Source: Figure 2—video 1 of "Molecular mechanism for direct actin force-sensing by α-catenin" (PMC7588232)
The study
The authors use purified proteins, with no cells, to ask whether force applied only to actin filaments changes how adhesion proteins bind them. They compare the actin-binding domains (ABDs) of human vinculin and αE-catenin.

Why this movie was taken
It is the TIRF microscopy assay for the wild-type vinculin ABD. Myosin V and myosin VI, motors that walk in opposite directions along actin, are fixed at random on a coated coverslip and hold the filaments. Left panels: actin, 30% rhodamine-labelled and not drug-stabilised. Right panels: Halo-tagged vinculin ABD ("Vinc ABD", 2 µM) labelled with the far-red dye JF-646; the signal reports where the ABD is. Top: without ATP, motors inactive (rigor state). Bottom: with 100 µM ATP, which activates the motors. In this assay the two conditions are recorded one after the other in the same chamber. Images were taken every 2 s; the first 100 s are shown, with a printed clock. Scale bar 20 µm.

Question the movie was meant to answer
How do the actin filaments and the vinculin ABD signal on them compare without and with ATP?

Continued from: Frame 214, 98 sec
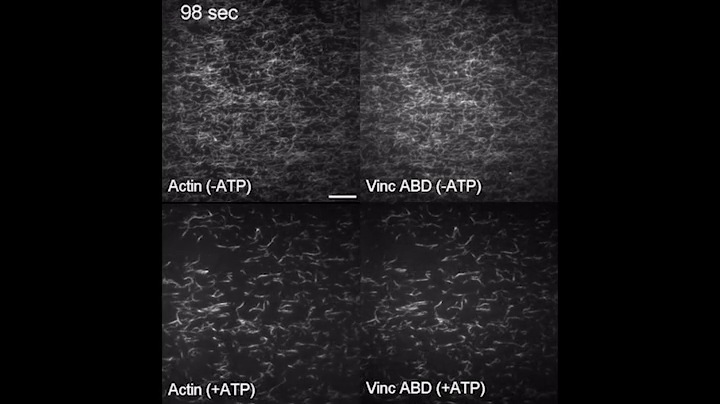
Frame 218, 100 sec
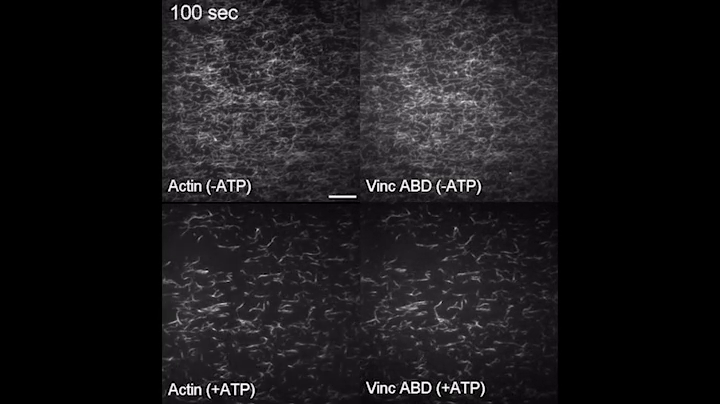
With ATP, loosely held ends keep slipping away from the surface while anchored parts stay put. The tail of the long curved filament at the upper left is thinner and dimmer in actin than at 98 s, though still traceable, and the hooked filament near the left edge is less distinct, so motors did not hold either firmly. In the middle of this network, the link to the bright bundle fades in actin but is clear in the vinculin ABD signal, which further weakens the idea that the ABD avoids it. To the lower right of that bundle, the arms of a star-shaped cluster join more brightly in both signals.

Without ATP, the rigor-held meshwork and its ABD pattern are unchanged. Over 100 s, ATP therefore goes with a sparser network and local rearrangement, while the ABD marks actin in both conditions. The ABD signal per actin signal along filaments is about 0.9 in display units both without and with ATP, so no ABD gain stands apart from actin. The study's own quantification found force-enhanced binding for αE-catenin's ABD but not vinculin's, which this movie fits but cannot prove from one compressed, display-scaled recording.

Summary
This cell-free system asks whether loading actin changes its binding by the vinculin ABD. Surface-fixed myosin V and VI walk in opposite directions, while the ABD remains free to bind and unbind. Without ATP, rigor motors hold a dense meshwork in place from 0 to 100 s, with the ABD in a matching pattern. With ATP, the network is already sparse at 0 s, probably because motors broke filaments, as seen in a later version of this dual-motor assay (PMC11343212), and weaker attachment released others. Most remaining pieces hold position while single filaments rearrange: about three quarters of the area covered by filaments at 2 s is still covered at 100 s, against nine tenths without ATP. Some changes last. A left-hand arc brightens at 20 to 28 s and persists, an S-shaped filament is lost piece by piece by 42 s, and a lower-left streak held from 34 s is mostly lost by 94 s. Others reverse. An L-shaped filament's end fades and returns from 8 s and stays only from 84 s, and a central stretch appears at 56, 62, 78 and 82 to 90 s with losses between, then flickers to 100 s. These rapid reversals fit loose segments crossing the TIRF layer better than gliding. The ABD largely follows.

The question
The movie answers this largely. The ABD marks actin in both conditions. Without ATP, both signals show a dense, stationary meshwork; with ATP, both show sparse, short filaments and bundle-like pieces, with local rearrangement. Total ABD signal is lower with ATP, but so is actin. Along filaments, the ABD signal per actin signal is the same, about 0.9 in display units in each condition and steady over 100 s; in the companion αE-catenin movie the same comparison rises about 2.4-fold with ATP. Brief mismatches run both ways, ABD ahead at 60, 92 and 100 s and actin ahead at 96 s, as expected of moving stretches captured at slightly different times. This agrees with the study's conclusion that force on actin does not enhance vinculin ABD binding. It is one field of compressed, display-scaled images, so raw ratios from repeats are needed, and load on individual filaments is not measured. It also does not contradict the catch bond formed when force passes through the vinculin ABD itself (PMC7588230), because here the ABD bears no load.

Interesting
1. Filaments share the same preferred axis in both conditions, as a moderate bias. Flow during loading probably aligned them before motors fixed them. I am sure of the bias, but not its cause. Rotating the flow direction, or loading without flow, would test this.

2. Bright, bundle-like pieces outlast faint ones with ATP: about 94% of their area persists to 100 s, against about 61% for the faintest. Stillness need not mean a motor stalemate, because the network in the companion myosin V-only movie persists about as well. Actin binding makes the vinculin tail dimerise and crosslink filaments (PMC10721916), so ABD crosslinks could share attachments; motor gathering could do the same. I am fairly confident of the persistence, less of the mechanism, and faint filaments are harder to follow. Omitting the ABD, or using a bundling-deficient mutant that still binds actin, would separate these.

3. Anchored filaments have ends or stretches that repeatedly leave and return, as at 42–62 s and 78–100 s. Motor grip may therefore be patchy, leaving load uneven along one filament. I am fairly sure of the reversibility, less so of uneven load. Labelled motors, simultaneous two-colour imaging and varied motor density would test whether grip sites match stable stretches and whether local ABD-to-actin ratios differ there.

